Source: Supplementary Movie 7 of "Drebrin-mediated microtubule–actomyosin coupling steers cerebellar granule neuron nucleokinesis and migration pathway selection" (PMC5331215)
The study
The authors culture cerebellar granule neurons from 7-day-old mice under conditions that recapitulate radial migration, and use live and super-resolution microscopy to ask how microtubules and the actin cytoskeleton work together as these neurons move. Such a neuron extends a leading process in its direction of migration. Drebrin is a protein already known to bind the sides of actin filaments and the microtubule plus-end protein EB3.

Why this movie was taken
To image growing microtubule ends together with drebrin, at a speed their structured illumination system could not reach. Green: EB3-2xVenus, marking growing microtubule plus ends. Red: drebrin E-2xKO1. No drug or knockdown is mentioned. Single panel, two colours merged; lattice light-sheet, deconvolved; each frame is a maximum intensity projection through the whole depth of the cell (planes 0.2 µm apart). The caption gives one stack every 17 s; 37 frames, so about 10 min if each frame is one stack. No clock is printed. Scale bar 2 µm. No cell parts are labelled in the frames.

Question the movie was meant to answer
Where are growing microtubule ends, and how do they move, relative to drebrin in a migrating neuron?

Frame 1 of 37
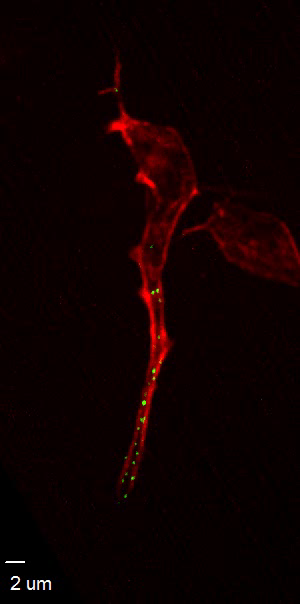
A cerebellar granule neuron migrates by extending a leading process, then drawing its nucleus and soma after it. Microtubules link the process to the soma, while cortical actin and myosin supply contractile force. EB3 binds only the growing plus end of a microtubule, so each EB3 spot is a polymerising tip, and stable or shrinking microtubules go unseen. Drebrin binds the sides of actin filaments and also EB3, so it could guide or capture microtubule tips at actin; the movie asks where the two meet.

The neuron is already polarised. Its rounded soma tapers into a process more than 20 µm long, probably the leading process, with a thin, branched process at the opposite pole. Drebrin outlines the cell as a cortical shell, seen as two rails along the process, and concentrates in small bumps and at the soma's corners. Growing tips cluster in the long process out to its end, with very few near the soma and one in the thin branch. Many lie between the rails, while some overlap drebrin, though a depth projection cannot prove contact. Growth direction is not yet readable. EB3 tips in other neurons commonly advance 0.1–0.3 µm/s, so at 17 s per stack individual tips may be hard to follow. The neighbouring neuron shows drebrin but no clear EB3 spots, perhaps from low expression.

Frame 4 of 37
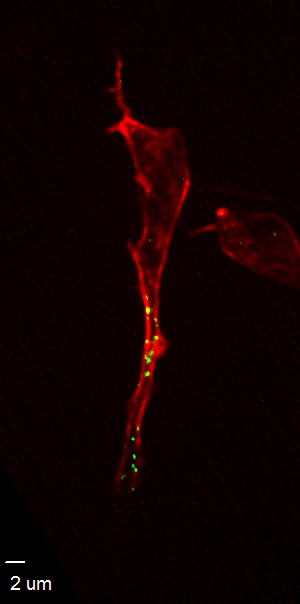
Microtubule growth stays concentrated in the leading process, but its tips turn over so quickly that nearly every stack shows a new pattern. The number of EB3 tips falls and rises between stacks, but a fixed spot outside the cell fades and brightens in the same stacks, so detection contributes to these swings. The current crowd in the proximal process beside a drebrin-rich bump, with fewer tips midway, may be chance rather than a lasting burst. Several of these tips now lie over the drebrin rails. One strong overlap stays at about the same place for two stacks, which could be a slowed tip or successive tips using one track. Direction is still unreadable.

The cortex is remodelling too. The base of the process tapers into a smoother funnel and one bump flattens, probably through actomyosin tension, but the soma's rear has not advanced.

Tips appear only briefly in the thin opposite process. The neighbour now shows faint EB3 spots, so it does express the marker, and a drebrin-rich knob has formed on its cortex.

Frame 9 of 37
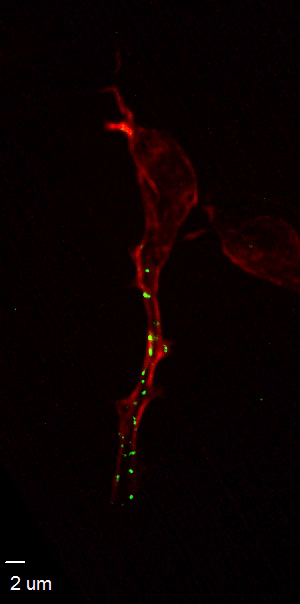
The soma is beginning to shift toward the leading process while its rear stays tethered. Its blunt trailing edge rounds off, and the shoulder nearest the neighbour moves about 2 µm forward. Drebrin thickens into a stub where the thin trailing process joins, and that process shortens or thins. Cortical actomyosin tension, with adhesion still holding at the stub, would explain this, though neither is labelled.

Growing tips remain in the leading process. They recur beside its drebrin-rich bump in most stacks, but they recur just as regularly and at similar density along the rest of the process, so nothing yet marks the bump as a special site of growth. Tips do appear inside the bump, in two separate stacks. Two tips flank a drebrin ridge in the soma for one stack only, and one lies just off the corner where the soma narrows into the process, on the side away from the neighbour. Direction is still unreadable.

Actin-based protrusions turn over too: a pointed side protrusion forms on the distal process, and the neighbour's knob gives way to a filopodium-like extension that nearly reaches this soma, then shrinks back.

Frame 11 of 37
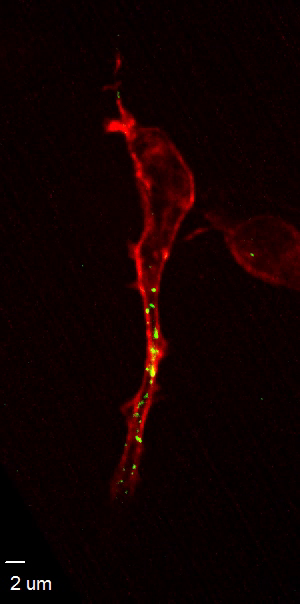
Microtubule growth is again visible all along the proximal and middle leading process, after a stack in which few tips showed there. The refilled stretch runs from the soma's funnel past the drebrin-rich bump, with the densest group overlapping drebrin just beyond it. Much of this recovery is probably apparent rather than a new burst of growth, because a fixed spot outside the cell brightens in the same stack. Tips return to the whole process, so the return does not single out the bump, and the process is narrow enough here for projection to create the overlap. None of the current tips clearly enters the bump's outer part. Drebrin also brightens over both cells and the background; I would not read it as drebrin recruitment.

The cortex keeps remodelling: the bump loses its point and becomes blunt, probably under actomyosin tension. The rear barely advances and its drebrin-rich stub persists, consistent with a lasting tether. A tip reappears in the thin trailing process, so microtubules can still grow there. Direction remains unreadable.

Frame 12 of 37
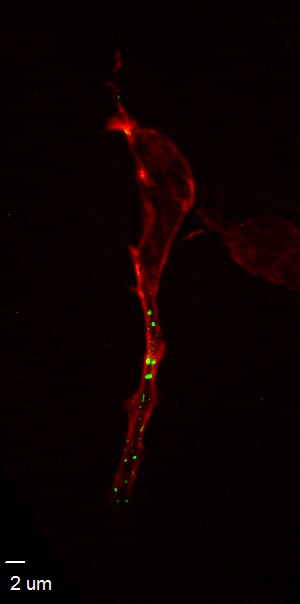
Microtubule growth continues along the leading process, but the dense group just beyond the drebrin-rich bump has resolved into a few separate EB3 tips. A close pair sits level with the lower edge of the bump with another tip just beyond it, so growing ends still recur at this site. They now lie mostly between the drebrin rails, which suggests that some of the earlier overlap came from crowding and projection. The tip nearest the soma in the funnel is gone, while small tips are scattered to the far end of the process. That pattern fits outward growth, but 17 s is too long to link individual tips.

Drebrin dims over both cells together, supporting the view that the previous brightening was not recruitment. It stays concentrated at the rear stub and along one side of the funnel, where a small point has sharpened, probably by local actin remodelling. The distal side protrusion becomes blunter. The soma does not clearly advance. The neighbour's bright tip disappears, consistent with brief growth.

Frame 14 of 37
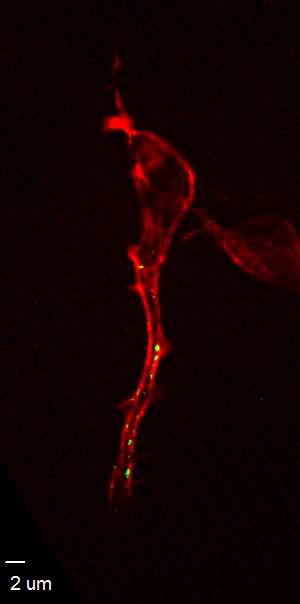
Microtubule growth reaches the drebrin-rich shoulder where the soma funnels into the leading process, on the side away from the neighbour. A tip overlaps this cortex in two successive stacks, and in the current one it lies across the base of the shoulder. That could be one slowed tip or two using the same route. Single spots lay on this cortex in earlier stacks too, so tips visit it repeatedly, although one overlap in a depth projection cannot show that drebrin holds them there. Farther along, tips increase in the distal process and then thin out, leaving a bright tip and smaller ones along the bump's side of the process. This return to the drebrin rail after the more central arrangement argues against a fixed path, though the process has narrowed here, making chance overlap likelier. Direction remains unreadable.

The actin cortex sharpens the bump and distal side protrusions into points, suggesting local actin growth or retraction around adhesions. Drebrin brightens over both cells, so I would not infer recruitment. One tip briefly overlaps the ridge in the soma. The soma and rear stub stay in place, consistent with continued tethering.

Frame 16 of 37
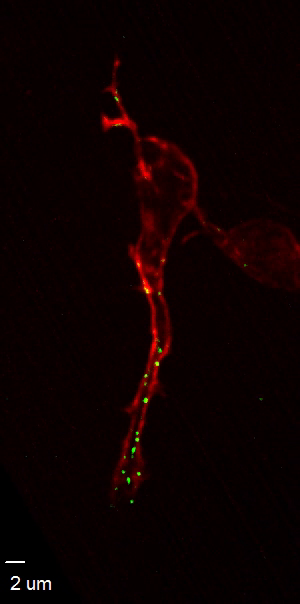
Microtubule growth looks dense along the leading process and then thins in its middle while staying dense near its far end, where the process widens and tips sit mostly between the drebrin rails. The rise coincides with brightening of fixed and scattered background spots, so detection probably exaggerates it, and 17 s gaps cannot link tips into a moving wave. In the funnel, several tips spread below the shoulder away from the neighbour, then lie along the drebrin-rich rail on that side, while two others lie over the opposite rail. Growth may follow the cortex on both sides, though projection limits the claim.

The rear begins to yield. Next to the stub, the soma's trailing edge draws forward by roughly half a micrometre, the neck to the drebrin-rich stub lengthens, and the stub thins into a fork, as if tension were pulling on a tether that still holds. Tips appear in the stub and trailing process in both stacks. Meanwhile the proximal process widens from about 1.6 to 2 µm, and the bump rounds into a bulge as the rails separate.

The neighbour's process now appears to touch this soma, one stack after a microtubule tip reached its end; growth may have supported that extension, but a single sequence cannot show cause.

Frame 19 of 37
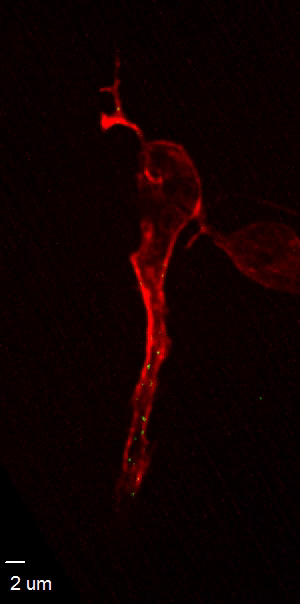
Microtubule growth repeatedly follows the drebrin-rich rail below the shoulder that faces away from the neighbour. Tips line it in successive stacks, peaking as two strong spots with smaller ones strung beyond, before only faint tips remain. Recurrence on this side of the relatively wide funnel makes a cortical route plausible, perhaps using drebrin–EB3 binding. Fainter spots also lie over the opposite rail, and projection plus colour bleed in the merged image make overlap weak evidence of contact. EB3 spots then weaken throughout both neurons in one stack, and so does the fixed spot outside the cell, so this is probably a detection dip rather than a collective growth arrest.

The cell body edges forward: the shoulder and the contact with the neighbour shift by about 1 µm, while the rear moves less. The neck to the rear stub stretches and curves, and the stub fills into a solid wedge, consistent with a tether still under load. The bulge flattens into a proximal process that stays near 2 µm wide, compared with about 1.5 µm early on, and drebrin spreads between its rails. That resembles the dilation described at the base of the leading process in these neurons (PMC4289176). The distal side point disappears. Drebrin strengthens most along the funnel and proximal process, suggesting local actin thickening or compaction; brighter signal elsewhere makes recruitment uncertain. The ridge in the soma curls into a hook.

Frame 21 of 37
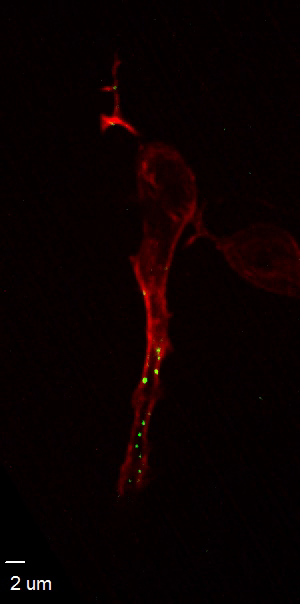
Microtubule growth becomes visible again along the leading process after two sparse stacks. Bright EB3 tips return beside the drebrin-rich bump and on both rails just beyond it, while the distal tips run almost single file between the rails, as if growing along a shared bundle. So growing ends lie over cortical and central parts of the process at once. In the funnel, one strong tip overlaps the same rail that tips lined before, on the side away from the neighbour, and a faint one lies over the rail facing the neighbour, so any cortical route is not confined to one side. The quick recovery fits a detection dip, because scattered background specks vanish and return with the tips, but the fixed spot outside the cell does not brighten, so a brief growth pause could also have contributed.

The soma slims by roughly half a micrometre without clear advance. The neck to the rear stub becomes barely visible, probably thinned under tension, though drebrin dims in both cells and I cannot call it severed. The stub and trailing process still contain tips. Inside the soma's corner facing the neighbour, short drebrin streaks appear and persist, possibly actin bundles bearing load, while the soma's hook closes towards a ring and then opens out.

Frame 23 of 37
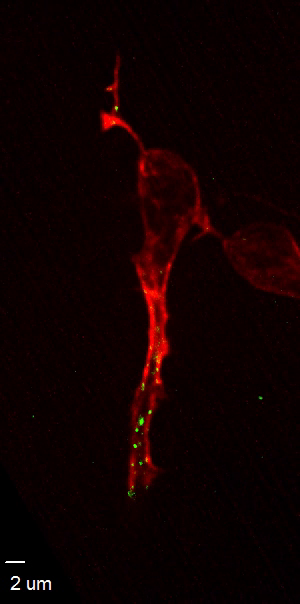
The soma's rear moves forward while its tether holds. The trailing edge advances by roughly 0.5 µm over two stacks as the rear stub stays put. The neck between them is continuous again, longer and straighter, so its near-disappearance was not severing. Drebrin marks the corner where the neck joins. The shoulder away from the neighbour barely moves, so the soma is probably being compressed from behind by actomyosin contraction. Drebrin brightens in both cells, but also reorganises at the base of the funnel into a band crossing between the rails, possibly contractile actin.

Growing tips become small and faint beside the proximal bump, while a dense group occupies the distal process, mostly between the rails, and reaches its end. The distal side point has regrown.

In the sparse trailing process, an EB3 spot sits successively closer to the stub over three stacks, at roughly 0.04–0.08 µm/s if it is one tip. This is the first hint of direction, suggesting growth toward the soma there, though separate tips could produce the same sequence.

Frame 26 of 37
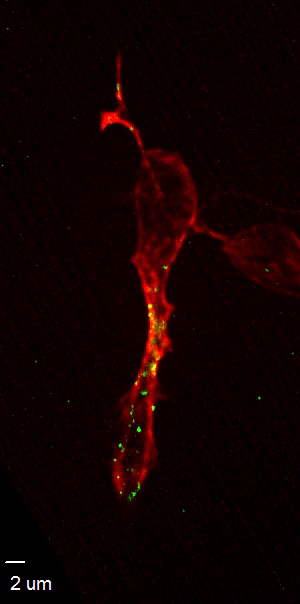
The distal leading process swells into a broad, spatula-like ending, from about 2.4 to 4.5 µm at its widest in two stacks, and microtubule tips spread through it. The drebrin rails bow apart near the middle first, then toward the end. Growing tips lie in the interior, along one rail and around the far margin. Local actin remodelling or relaxed cortical tension probably opened the space. Tips were dense here beforehand and few showed as widening began, but that stack was also poorly detected, so the part played by microtubules is open.

EB3 then returns, most densely over drebrin from the funnel to the bump, where part of the signal is a haze rather than separate tips. Scattered background specks all but vanish with the tips and return with them, so a detection dip is the likelier reading; the fixed spot outside the cell stayed bright throughout, so a brief growth pause is not excluded.

The soma's trailing edge hardly moves, while the neighbour's broad contact is drawn out into a thin strand. The stub's neck now continues as a drebrin streak along the soma, perhaps an actin cable carrying load. The funnel band disperses, so it was transient. In the trailing process, the inward EB3 sequence stalls and vanishes, and signal later reappears farther out, weakening my directional hint.

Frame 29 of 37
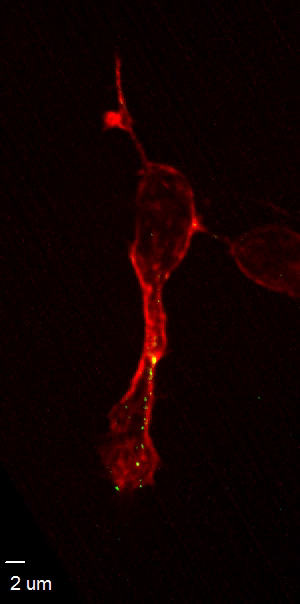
The soma now advances, its rear moving about 1.3 µm over three stacks while its front rounds into the funnel. The shoulder away from the neighbour barely moves, so the soma is being drawn past its old outline. Its tether holds: the neck straightens and loses drebrin, while the stub rounds into a drebrin-rich knob. Actomyosin contraction probably drives this. The drebrin streak inside the soma fades within a stack, arguing against my lasting actin cable.

The distal ending spreads to about 6 µm without lengthening, and a drebrin meshwork fills it. Growing tips stay mostly along one side, with a few near the far margin, so the new area looks actin-led rather than pushed out by microtubules, although only growing ends are labelled.

The EB3 cluster's soma-side limit shifts progressively toward the lower bump, leaving the proximal process nearly empty. That fits outward growth, though tips could also simply stop there. A bright overlap with drebrin persists at the bump's distal edge. Overall EB3 then falls, but the fixed external spot dims too, so detection may contribute. The neighbour draws back, thinning its strand.

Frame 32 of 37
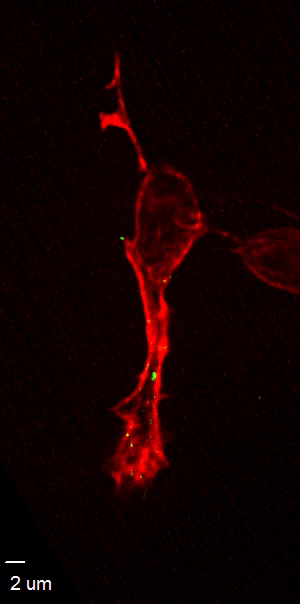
Growing microtubules now appear through the widened distal ending while its actin cortex contracts or bundles around them. EB3 tips lie in the interior and on the opposite rail as well as along the former single side for two stacks, then only a few show; background specks vanish in that last stack, so much of the fall is probably detection. Drebrin coarsens from a meshwork into thick strands as one side draws in, leaving a sharp point and narrowing the ending by about 2 µm in places. Partial retraction by actomyosin tension would explain this.

Just beyond the bump, a bright EB3 cluster holds its place for two stacks, first over the rail and then just inside it, so it is a paused tip or repeated growth there. A cluster about 2.5 µm nearer the soma preceded it; one moving group would give roughly 0.14 µm/s outward, but the link is unproven.

On the side opposite the neighbour, the shoulder flares into a drebrin-rich point. An EB3 spot sits there first, then just past its edge. Spots lay just off this corner several times before it flared, so a thin, drebrin-poor extension may persist there, entered now and then by microtubules.

The soma's rear stalls while the tether's neck keeps its width of about 0.6 µm, so nothing shows that its load has eased.

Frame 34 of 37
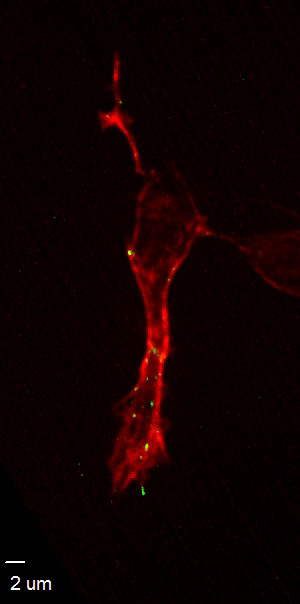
Microtubules give a fair hint of outward growth in the leading process. Just beyond the bump, the brightest EB3 group lies about 1.4 µm farther out in each of two stacks, ending as a smaller tip. If it is one group, that is roughly 0.09 µm/s, just inside one drebrin rail. A second spot still sits at the pause site in the first of these stacks, so the group that paused may not be the one that advanced. Near the far end, a bright spot over drebrin is followed by one about 3 µm farther out, past the visible drebrin edge. A fast tip entering thin, drebrin-poor membrane would fit, but another spot also appears closer to the soma, so this link is weaker.

The distal actin network re-spreads, filling its indented side as drebrin strands align lengthwise, so the retraction I described was transient.

The soma's rear flattens forward by about 1 µm, leaving faint strands that may be retraction fibres, although drebrin also dims generally. The tether remains. The flared shoulder point draws in, and EB3 reappears over its drebrin.

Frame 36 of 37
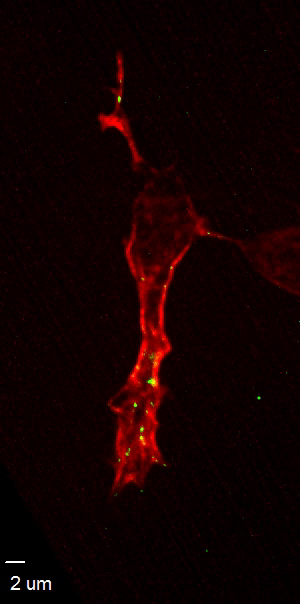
Microtubule growth appears to fill the leading process for one stack, then shows as a few bright tips. Detection exaggerates both changes: the fixed external spot and scattered background specks brighten with the rise, and the specks fall back with the tips, although the fixed spot stays bright, so some tips may also have stopped growing. At the bump, a strong EB3 overlap on the drebrin rail is followed by a compact cluster about 2.7 µm farther out; as one group, that gives about 0.16 µm/s outward, though crowding leaves the link unproven. The bump broadens from a thin spike into a triangular point after the overlap, but the spike began earlier, so microtubules need not have triggered it.

The distal ending narrows by about 0.5 µm as drebrin thickens along its margins, probably through actin bundling. Nothing visible protrudes where the tip had passed the drebrin edge.

The tether's drebrin-rich neck shortens by about 1 µm toward its stub, leaving faint strands to the soma, so it may be weakening. EB3 leaves the shoulder as its point flattens. In the trailing process, EB3 appears farther out, then closer in, so direction there stays unresolved.

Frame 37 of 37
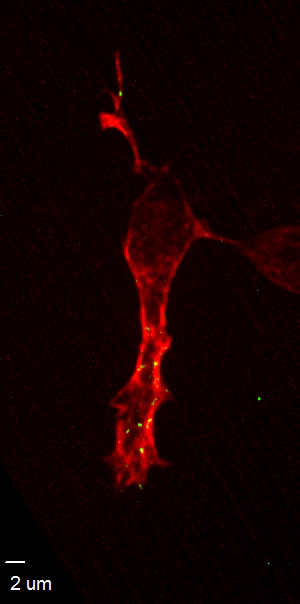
Microtubules lie in places where the leading process's actin cortex is reshaping. Just beyond the bump, a drebrin-rich side point sharpens from a faint swelling, with an EB3 spot at its edge. At the distal ending, short spikes strengthen on both margins, near where tips lay one stack earlier. Microtubule tips might promote these protrusions, but drebrin was already faintly present at some of them, and many tips elsewhere have no such effect.

The compact group beside the drebrin rail gives way to an elongated one about 2 µm farther out, and an interior tip may have advanced similarly. Both fit outward growth at about 0.12 µm/s, though neither link is proven.

The soma's rear tapers toward the tether, still joined by thin drebrin strands, so it has not clearly released. The proximal leading process has widened to almost 3 µm, about twice its early width, and holds few growing tips.

Over the movie, growing tips lie both between and over the drebrin-lined margins, including at the bump and shoulder. That is compatible with local guidance or capture, but the overlaps are no more frequent than chance once colour bleed is allowed for, so they do not show binding.

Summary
The neuron moves its soma toward a leading process that holds most of its microtubule growth. EB3 marks only polymerising plus ends, while drebrin outlines the actin-rich cortex. Over about 10 min, growing tips stayed concentrated in the leading process, with few in the soma and occasional ones in the trailing process. The pattern changed almost every 17 s. Much of the stack-to-stack swing in tip number follows background specks, so it reflects detection rather than bursts or pauses of growth.

The soma's rear began shifting by about 2.3 min, advanced about 0.5 µm near 6 min and 1.3 µm near 8 min, and ended roughly 4 µm forward. A drebrin-rich stub stayed almost in place behind it, connected by a stretching neck that had not clearly released. The process did not lengthen, so the soma closed on its tip, probably by actomyosin contraction against adhesions, neither of which was labelled.

From about 4 min the base of the leading process widened, from about 1.5 to almost 3 µm by the end, and growing tips became scarce in its first 3 µm. From about 7 min, the distal process widened from roughly 2.5 to 6 µm and filled with a drebrin meshwork, which later coarsened into strands and marginal spikes.

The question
The movie answers partly. It shows location best: growing tips lie mainly in the leading process, both between the drebrin-rich margins (frames 12, 21) and over them, including at the proximal bump (frames 11, 21, 29, 36) and at the soma's shoulder away from the neighbour (14, 16, 34). The overlap is not evidence of contact. Colour bleed in the merged image puts apparent drebrin under every tip, and once it is allowed for, tips lie over drebrin about as often as chance predicts. Guidance or capture by actin remains possible; no perturbation tests drebrin's role here.

Movement is less clear. Sequences in frames 30–37 fit outward growth at about 0.09–0.16 µm/s, close to the 0.11 µm/s median measured in other neuronal growth cones (PMC6056669). But 17 s gaps leave individual tips unlinked, and tips pooled over the whole movie show no reliable outward bias. Direction in the trailing process is unresolved.

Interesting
1. The base of the leading process roughly doubles in width as the soma closes on it, beside a drebrin-rich bump that stays almost fixed. In these neurons an actin-rich dilation here widens as the Golgi enters, before the soma moves (PMC4289176), so this may be the same step. I am confident of the widening, but organelle entry is a guess, as is the bump acting as an adhesion. Tips crowd the bump no more than the rest of the process early on, and only modestly later. Test: image centrosome, Golgi and paxillin with EB3 at 1–2 s intervals.

2. The distal process broadens without lengthening, and its new area holds drebrin meshwork but few tips on one side, suggesting actin-led spreading. I am confident of the widening, but less so of the actin lead, because tips were poorly detected as widening began. Test: image F-actin and total tubulin, comparing Arp2/3 inhibition with low-dose nocodazole.

3. The trailing stub holds while its neck stretches, and the neighbour stays joined to the soma by a strand. Such somas are known to slide past adhesions that come apart only later in the trailing process (PMC4289176), so the stub may not resist much. I am confident both links persist, but unsure they carry load. Test: cut each by laser and measure recoil and soma speed, with and without blebbistatin.

